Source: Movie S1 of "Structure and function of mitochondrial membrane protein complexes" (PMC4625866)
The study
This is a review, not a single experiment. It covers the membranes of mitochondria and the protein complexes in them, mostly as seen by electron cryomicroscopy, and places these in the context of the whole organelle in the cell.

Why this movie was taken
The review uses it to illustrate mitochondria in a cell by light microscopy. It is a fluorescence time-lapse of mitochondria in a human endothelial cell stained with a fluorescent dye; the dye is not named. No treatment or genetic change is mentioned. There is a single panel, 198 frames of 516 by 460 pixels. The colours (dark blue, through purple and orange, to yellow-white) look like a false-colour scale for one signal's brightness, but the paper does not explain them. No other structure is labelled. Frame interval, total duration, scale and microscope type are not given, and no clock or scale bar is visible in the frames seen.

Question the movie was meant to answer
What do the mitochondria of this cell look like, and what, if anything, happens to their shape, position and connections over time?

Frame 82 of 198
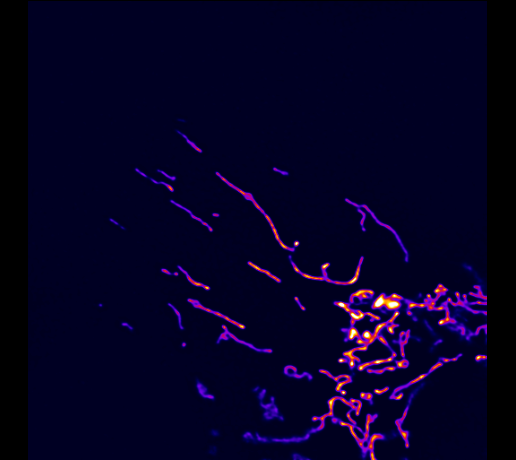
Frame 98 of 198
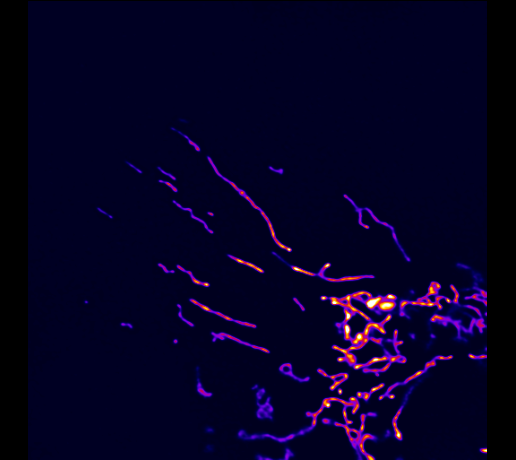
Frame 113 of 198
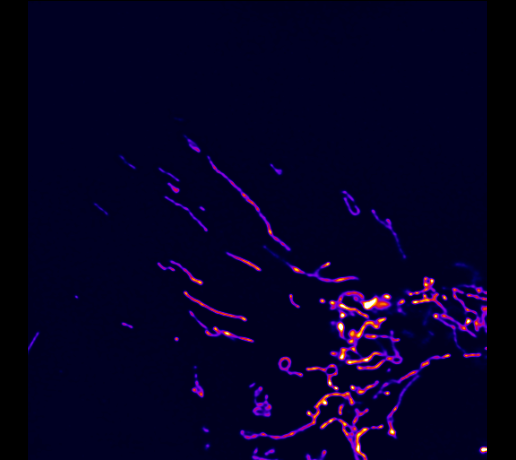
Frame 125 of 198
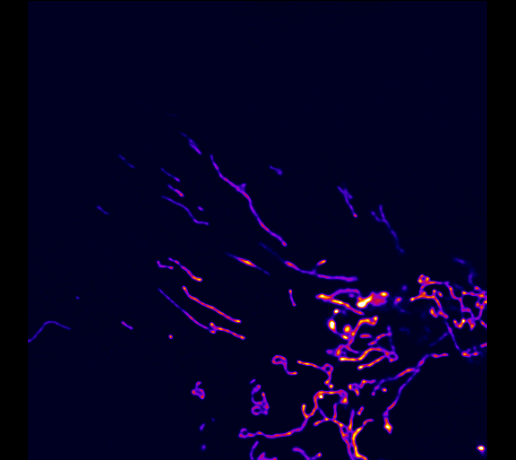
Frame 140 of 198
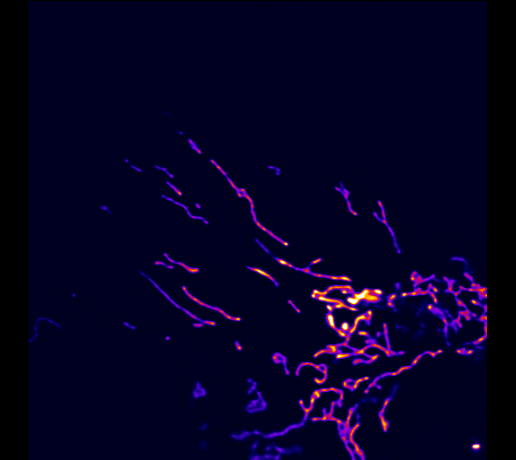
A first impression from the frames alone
A mitochondrial loop vanishes and re-forms at nearly the same cytoplasmic site, from which a side arm later projects. Seen: the tubule's ring shrinks to a knob by about frames 74-85 and is gone by about 91-98, leaving a plain thread. A loop is back by about frames 124-130 at almost the same place where the knob disappeared, and it stays close to that place to about frame 187, opening and tightening. At frame 198 the outer end has shortened and a side arm projects from about the same point. The notes treat the ring as a flexible fold but do not remark on its fixed address. Inference: something outside the mitochondrion may mark the site, such as a microtubule crossing, an ER contact or an anchor. A tubule held there would buckle into a loop when slack and could be drawn onto the crossing track as an arm. A permanent feature within the tubule, such as a stiff or partly split segment, is the alternative.

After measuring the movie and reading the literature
A mitochondrial loop tightens, nearly vanishes, then reopens
A small loop in one long mitochondrion first travels along with it, then closes to a plain thread and reopens at about the same place once the mitochondrion has stopped moving, so its fixed address does not by itself show an outside anchor.

What cannot be tested comes first. The movie has one channel, one plane, no clock and no scale, so no anchor, motor or tension can be shown. The account rests on one loop and one long closing-and-reopening episode in one cell.

Seen: a long outer mitochondrion carries a small loop that tightens to a knob by about frame 90, is a nearly plain thread with flickering swellings to 119, and reopens at 120-121. Width at the loop goes from 2.1 to 1.27 and back to 2.69, against 1.2-1.3 elsewhere on the tubule. It reopens within about 4-6 pixels of where it closed. A thin side arm leaves it at 197-198 and reaches about 28 pixels. Focus drifted in part of the field during the closing, but was sharp again there at 105-121, while this loop was still mostly closed.

The proposal that an outside mark fixes the site fails for the first 85 frames. There the loop travelled about 50 pixels with its mitochondrion, while two trackable neighbours shifted 12.5 and 16.6 pixels. After frame 90 the tubule largely stalled, so an internal feature and a cytoplasmic mark predict nearly the same address.

I tried to separate them. Favouring an internal feature: a dim neck stayed 22-27 pixels from the loop over frames 61-119, and loop-to-inner-end distance was 67-68 pixels before closing and 67 after reopening. Against it: these distances grew substantially in earlier frames; that distance rose to 77 while the loop was closed; the loop's steps do not follow the inner end; and after frame 120 the neck, now faint and uncertain, drifts about 10 pixels while the loop stays. An anchor gained late therefore remains possible, at about one in four.

Stretch is a plausible cause of closing, but only around the episode itself. Width and length are anticorrelated after detrending in frames 90-130 and not convincingly in 27-90 or 120-178. Fold, true closed ring and edge-on rotation cannot be told apart. The site is not exclusive: another loop and a spur appear elsewhere on this tubule. A neighbouring mitochondrion also carries a loop around.

The source review's passages on the movie mention only division and fusion, and Fig. 1 is a schematic. Loops and lassos in healthy cells and active branching are reviewed in PMC11216622. What is left is one tracked example of a loop closing and reopening: a modest new case of known mitochondrial flexibility.

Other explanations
1. Anchor gained at about frame 90 (microtubule crossing, ER contact): about 25%. FOR: loop slope near zero afterwards (0.008 and -0.002 px/frame); it stays put while the outer arm shortens and while the putative neck drifts. AGAINST: the tubule stalls too (outer slopes 0.13, -0.02); the loop still wanders 8-14 px; loop-to-inner-end distance matches before and after.
2. One fixed cytoplasmic site through the whole movie: about 2%. AGAINST: about 50 px of travel.
3. Chance recurrence of unrelated folds: about 10%. FOR: second loop at 143-149, spur at 178-180. AGAINST: loop phases fall on one kymograph ridge.
4. Focus change or a loop turning edge-on hides an intact loop: about 15%, and can coexist with the best explanation. FOR: lower-left mitochondria blur at about 73-97, overlapping the closing; intact collapsed loop not excluded. AGAINST: this tubule stays sharp, and it is still mostly closed at 105-119 when the lower left is sharp again. Edge-on rotation remains untested.
5. Splice, duplication or display artefact: under 2%.

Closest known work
Nearest: PMC11216622 (opened at passages), a review of donut and lasso mitochondria, said to occur frequently in healthy cells and formed by self-fusion, plus branching by active tubulation and retraction. Same: a loop in an untreated cell, a side arm. Left as new: following one mid-tubule loop as it is carried, closes and reopens, n = 1.
PMC7478960 (opened at passages): KIF5B-driven thin tubules extend and retract, initiation marked by ER. Same: a thin dim arm extends fast at 197-198. Differs: ER imaged there; no loop closing and reopening in passages read.
PMC10008531 (opened at passages): cytoskeleton bends mitochondria and drives shape fluctuations; ringed forms listed. Differs: analyses curved filament shapes.
PMC3188504 (opened at passages): loops (donuts and horseshoes) as a shape class in CHO cells. Differs: classification, not tracking.
PMC5762872 (opened at passages): most uncoupler-induced rings lack a true hole. Differs: drug-treated globules.
PMC9626967 (opened at passages): nothing relevant on loops found.

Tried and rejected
Hidden collapsed loop from intensity: 21% of frames 91-119 above null, against 96% of frames 120-142 with the same measure; no claim. Unreeling of loop into the outer arm: excess falls only from about 8 to 3 px while that arm gains about 20 px. Width-length coupling as a general rule: fails after detrending in 27-90 and 120-178; kept only for 90-130. Neck as a material mark after frame 120: no longer follows the loop, identity uncertain. Whole-frame registration: unreliable because the network changes shape. Inner-end positions before about 27 and after about 178 not relied on (contacts, breaks at dim necks). Searches on buckling, looping and donuts gave no closer result.

